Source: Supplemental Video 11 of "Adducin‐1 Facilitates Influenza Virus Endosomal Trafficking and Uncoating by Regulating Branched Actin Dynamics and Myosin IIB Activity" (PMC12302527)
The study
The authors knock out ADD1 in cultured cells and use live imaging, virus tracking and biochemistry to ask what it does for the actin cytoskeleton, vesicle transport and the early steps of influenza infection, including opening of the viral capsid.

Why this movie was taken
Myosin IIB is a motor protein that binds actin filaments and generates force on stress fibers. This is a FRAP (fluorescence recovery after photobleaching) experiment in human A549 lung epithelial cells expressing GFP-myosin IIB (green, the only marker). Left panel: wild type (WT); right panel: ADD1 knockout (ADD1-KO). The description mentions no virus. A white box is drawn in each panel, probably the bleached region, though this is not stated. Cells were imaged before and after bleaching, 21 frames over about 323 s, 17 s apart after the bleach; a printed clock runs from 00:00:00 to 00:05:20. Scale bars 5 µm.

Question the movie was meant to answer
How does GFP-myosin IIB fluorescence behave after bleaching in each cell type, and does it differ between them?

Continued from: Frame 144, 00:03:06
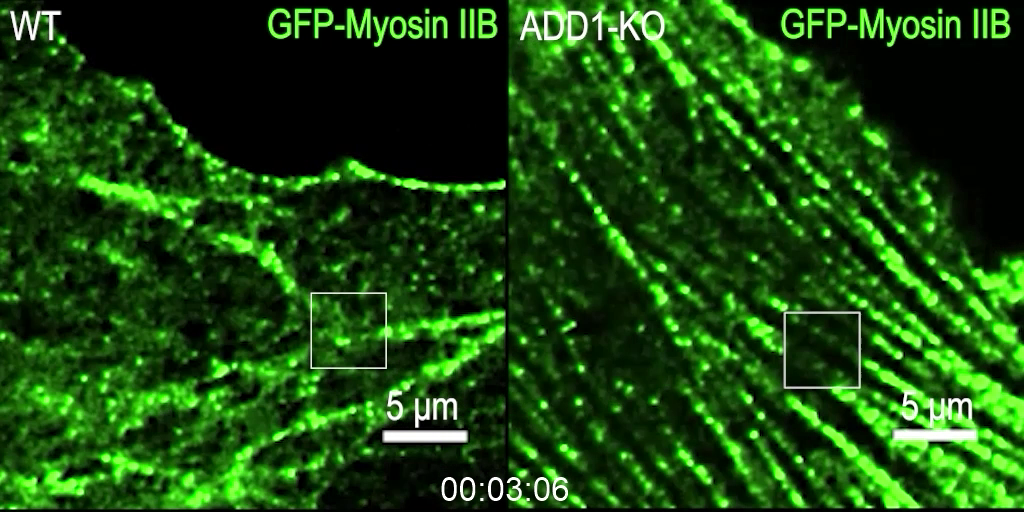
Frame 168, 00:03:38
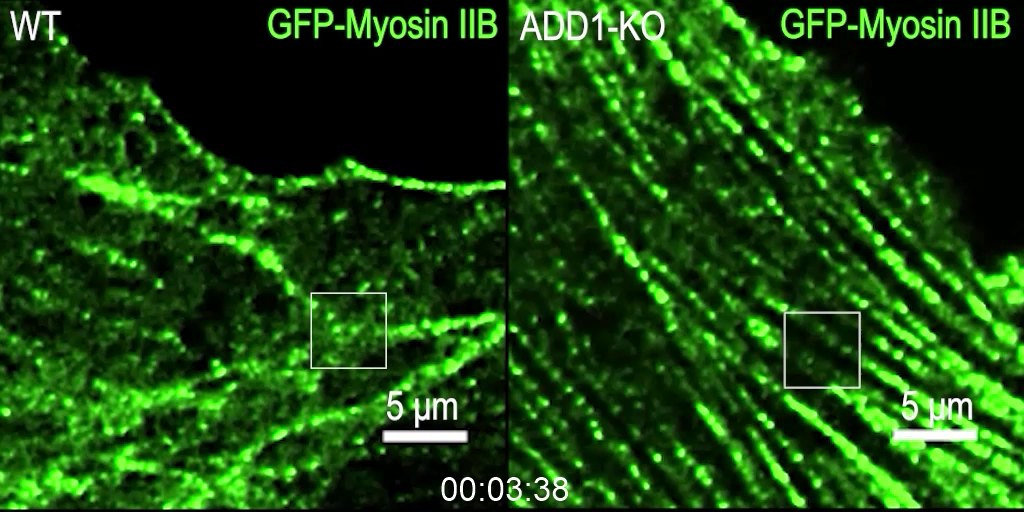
Wild-type myosin IIB continues to accumulate in the bleached patch without restoring the bundle: more than four fifths of the lost signal is back. In the first of two new samples, about 205 s after bleaching, several brighter specks lie near the end of the straight bundle, so assemblies there may outlast one interval. By the second, at about 220 s, specks are still present but scattered more widely through mottled haze. Small filaments probably bind surviving actin, and their total grows although they do not align into a row.

Beyond the box, loose wild-type clusters draw into a more continuous band on the side away from the curved bundle, while the cytoplasm between the two becomes sparser. Myosin may be condensing onto shared actin, though focus could contribute. The curved bundle's end fades again, so its link to the patch remains unstable.

The knockout box holds six or seven faint specks, almost all on the paths of the bleached fibers, at under three tenths of its lost signal. Fibers around it keep their paths as their beads regroup, so the genotype difference persists past three minutes, in how much returns rather than in whether myosin returns at all.

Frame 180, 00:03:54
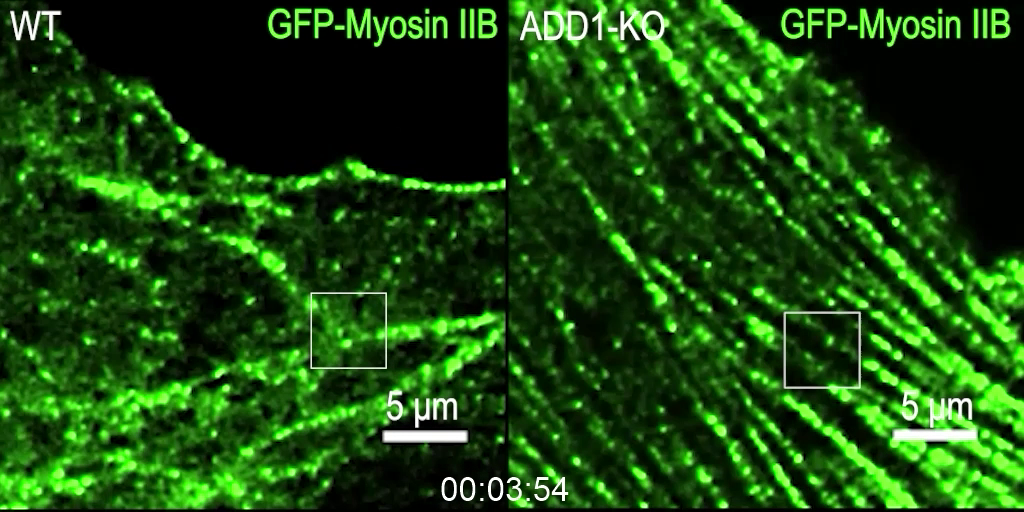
Wild-type myosin IIB may be starting to reconnect its bundles across the bleached patch, which has now regained about nine tenths of its lost signal and is twice as bright as the cytoplasm toward the free edge. In the one new sample, about 240 s after bleaching, the curved bundle's end reaches the box again, a mottled streak continues from it into the patch, and a bright speck sits inside near the end of the straight bundle. On the opposite side, the loose band narrows into a more continuous beaded strand leading to the box border, roughly toward that straight bundle. Myosin filaments may be aligning on actin that still spans the patch. Earlier strands and specks dissolved within an interval or two, however, so this becomes rebuilding only if it persists, and sharper focus could contribute to the narrowing.

The knockout box rises to about a third of its lost signal, as brighter specks appear along the two bleached fiber paths with dark gaps between them. Around it, fibers keep their paths while beads regroup and some rows look finer. Myosin is probably rejoining the bleached stretches, but slowly.

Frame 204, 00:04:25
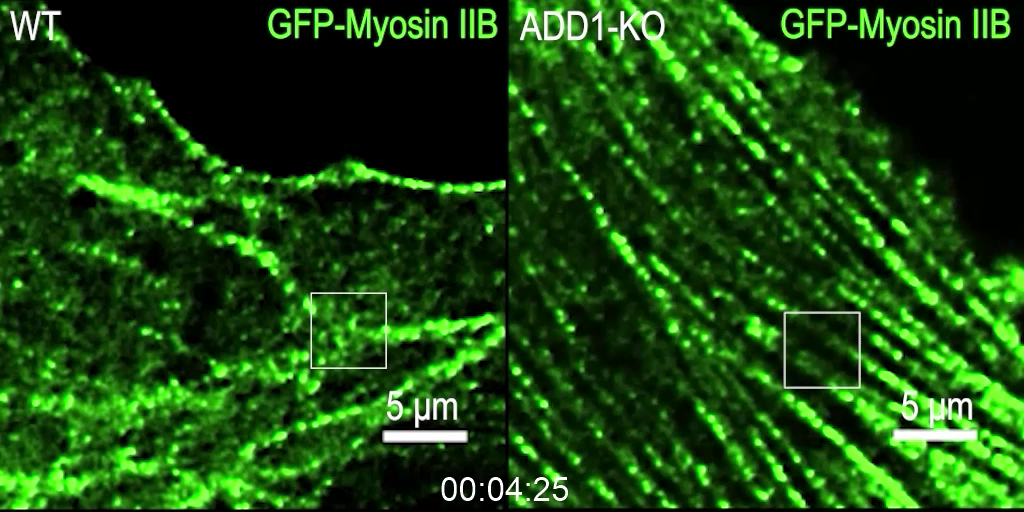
Wild-type myosin IIB has regained nearly all of the brightness it lost in the patch, but not its former arrangement. In the first of two new samples, about 255 s after bleaching, the streak and bright speck give way to grainy signal more than twice as bright as the cytoplasm toward the free edge. In the second, at about 270 s, specks and short strands extend into the patch from the end of the straight bundle, without a continuous beaded row across to the curved one. The possible bridge was therefore transient. Much of the returned myosin is probably in short assemblies, since soluble molecules alone should only even the signal out.

Outside the patch, the strand that had narrowed toward the box loosens again, whereas the curved bundle becomes more continuous as puncta beneath it fade. Myosin may be shifting between small assemblies and bundles, though focus could contribute.

The knockout box stays near a third of its lost signal. In the first sample eight faint specks line the bleached fiber paths, several in a short row; in the second, fewer stand out and the signal is smoother, still drawn out along the fibers. The stretches remain much dimmer than the fibers beside them after four minutes, fitting slow exchange or scarce soluble myosin.

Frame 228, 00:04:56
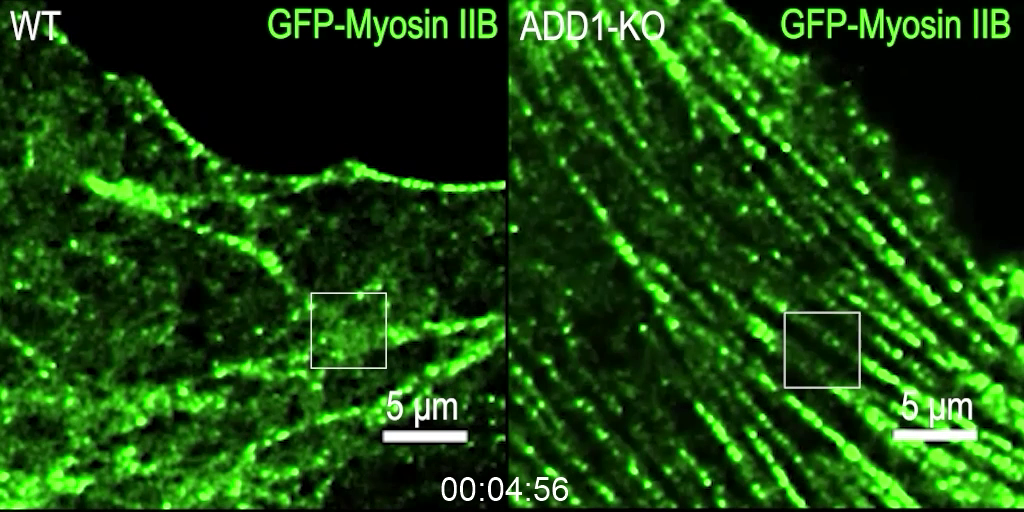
Wild-type myosin IIB holds the bleached patch close to its pre-bleach brightness, probably in many small assemblies as well as soluble molecules. In the first of two new samples, about 290 s after bleaching, the box holds mottled haze and a few specks. In the second, at about 305 s, a dense, grainy cloud lies beside the straight bundle's end. Both samples are more than twice as bright as the cytoplasm toward the free edge. Diffusion alone should only even the signal out, so unresolved short filaments could explain the excess, though a thicker cell region or focus could too. There is still no beaded row across the patch. A short row beneath the curved bundle also disappears, and the curved bundle's end thins beside the box.

The knockout box stays near a third of its lost signal, with about seven specks along the bleached fiber paths, including one near its border that does not grow into a continuous row. Nearby fibers keep their paths while their beads regroup. Myosin is returning to the bleached stretches, but far less of it than in the wild-type patch.

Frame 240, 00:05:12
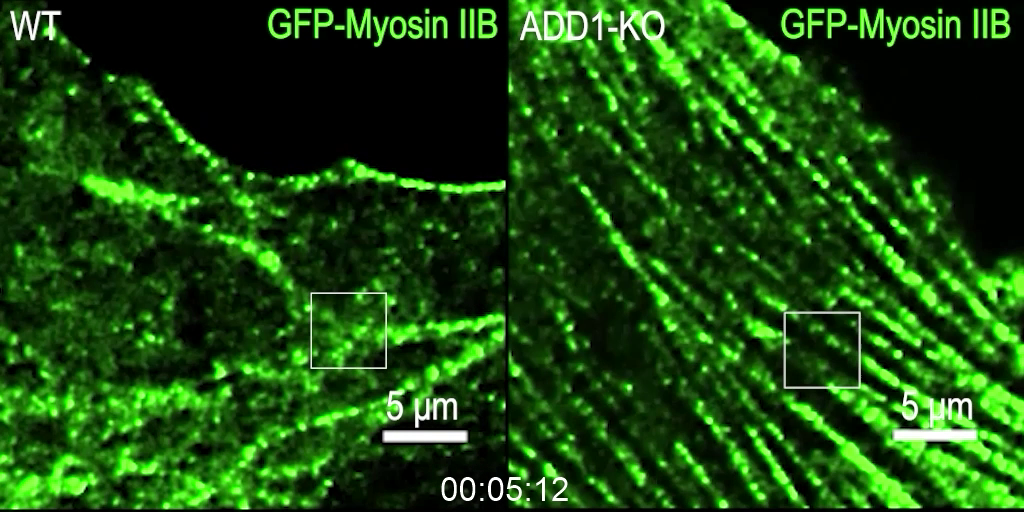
Wild-type myosin IIB in the bleached patch is exchanging between grainy haze and small assemblies at a nearly constant, high total. In the one new sample, about 320 s after bleaching at the stated interval, the dense cloud breaks into separate specks and a short, irregular slanting strand near the straight bundle's end, with dimmer gaps between. The box as a whole stays as bright as before, so the same amount of myosin has been rearranged rather than lost. Short filaments may have clustered on surviving actin while others came apart, or focus may have changed. No beaded row connects the straight and curved bundles.

Unbleached wild-type myosin is remodeling too: part of the curved bundle's middle thins, its end beside the box stays faint, and puncta beneath it regroup.

The knockout patch reaches about 36% of its lost signal, with seven specks, all on the paths of the bleached fibers, and gaps still at their starting level. Nearby fibers keep their paths as their beads regroup. The difference fits slow filament exchange, with scarce soluble myosin still possible, in one cell of each genotype.

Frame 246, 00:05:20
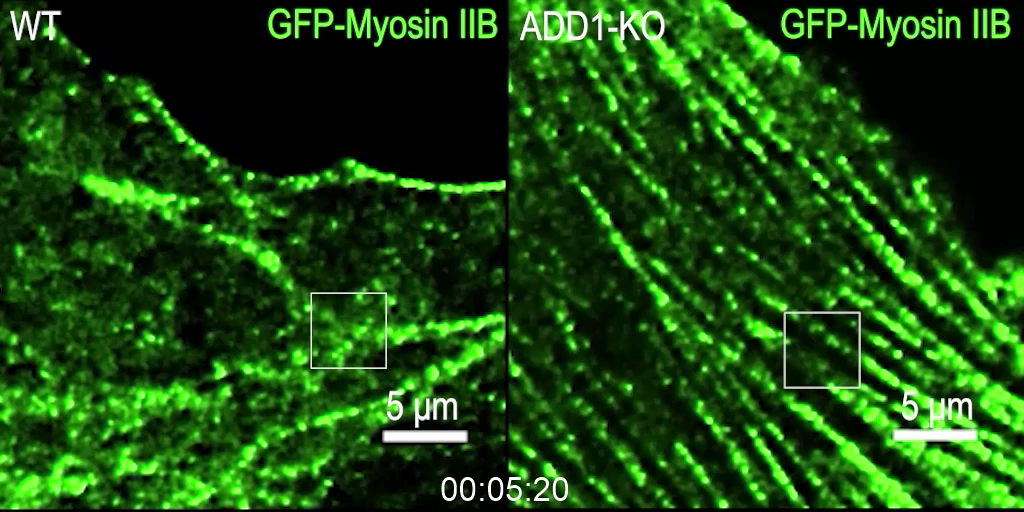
Myosin IIB shows no new exchange in either cell: specks in both boxes and beads along the knockout's fibers repeat unchanged, so this is most likely the last image, about 320 s after bleaching, still held on screen.

The movie ends with the wild-type patch close to its pre-bleach brightness, but with the myosin spread through specks and short strands rather than rebuilt as the original bundles. The knockout patch has regained roughly a third of its lost signal, almost all on the paths of the bleached fibers, and stays much dimmer than the fibers beside it. Its gaps refilled early, so slow exchange of filaments explains the deficit better than slow diffusion, though a small supply of free myosin could add to it. The brightest beads were saturated before bleaching, so both fractions are upper estimates. The boxes covered different architectures, a loose junction versus dense parallel fibers, so local organization could also contribute. For comparison, the sister isoform myosin IIA recovered only about 37% in 290 s in stress fibers of U2OS cells that have ADD1 unmodified [PMC13296757]. Neither curve shows how losing a barbed-end capper would cause the difference.

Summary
Myosin IIB bipolar filaments pull on actin in stress fibers and exchange molecules with a soluble pool, so recovery after bleaching reports how fast unbleached myosin arrives and stays. Before bleaching (00:00:00), the wild-type cell has a few bundles and many puncta, while the knockout cell is packed with parallel beaded fibers. Bleaching at 00:00:15 darkens both the fibers and the haze in each box. The clock holds each image for about 16 s; the stated interval is 17 s, so the 20 post-bleach images span 323 s.

In wild type, haze returns by 00:00:31 and passes the brightness of the cytoplasm toward the free edge by 00:01:02. Half of the lost signal is back by 00:01:34, about 85 s after bleaching, and about 97% by 00:05:12. The late signal is more than twice that cytoplasm, so much of it is probably in small assemblies. Specks and strands form and disperse without rebuilding the original bundle. In the knockout, the gaps between bleached fibers regain their level by 00:01:02, but the box reaches only about 21% at 00:02:05 and 36% at the end, as specks appear along the fiber paths. Outside both boxes, myosin keeps rearranging while the main bundles and fibers keep their paths.

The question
Yes for these two cells: GFP-myosin IIB recovers nearly to its starting brightness in wild type and to about a third in the knockout. The difference appears at 00:00:31 (22% against 6%) and persists to the end. Both rises fit similar time constants of about two minutes, so the cells differ mainly in how much exchanges within five minutes, although a slow phase could lie beyond the movie. Saturated pre-bleach beads make both fractions upper estimates. The comparison supports reduced myosin IIB turnover without ADD1. Early return of the knockout's haze argues against slow diffusion, but cannot separate slow filament exchange from scarce free myosin. The movie shows one cell of each genotype, differently organized boxes and no rescue. Even along the old bundle path, the wild type recovers about 60%, against about 30% on the knockout's fibers. The movie does not show how ADD1 loss acts, and it does not address influenza entry.

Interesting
1. Knockout recovery is confined to the bleached fibers' paths, while the gaps refill within about 50 s. Myosin probably rejoins surviving actin slowly. Confidence is moderate, because one cell is shown and supply was not measured. Single-molecule tracking on similar fibers in both genotypes would measure residence times.

2. The bleached gap in the knockout's fibers stays at the box borders, with no clear shift beyond about 0.3 µm in five minutes. Myosin probably flows little along these fibers, perhaps under balanced tension. Confidence is moderate: drift was small, but one fiber edge was followed most closely. Tracking bleached stripes with an actin marker would test flow, and laser cutting would test tension.

3. The wild-type patch regains its total but not its pattern: the old bundle path stays dimmer than before, and areas beside it become about twice as bright. Myosin released from filaments can start new filaments or join existing ones [PMC13031461], so bleaching may have exposed ongoing remodeling of a loose junction; photodamage to the old bundle is another possibility. Confidence is low to moderate, given saturation and coarse sampling. Two-color TIRF imaging of myosin and actin, with unbleached junctions as controls and ADD1 rescue, could test this.

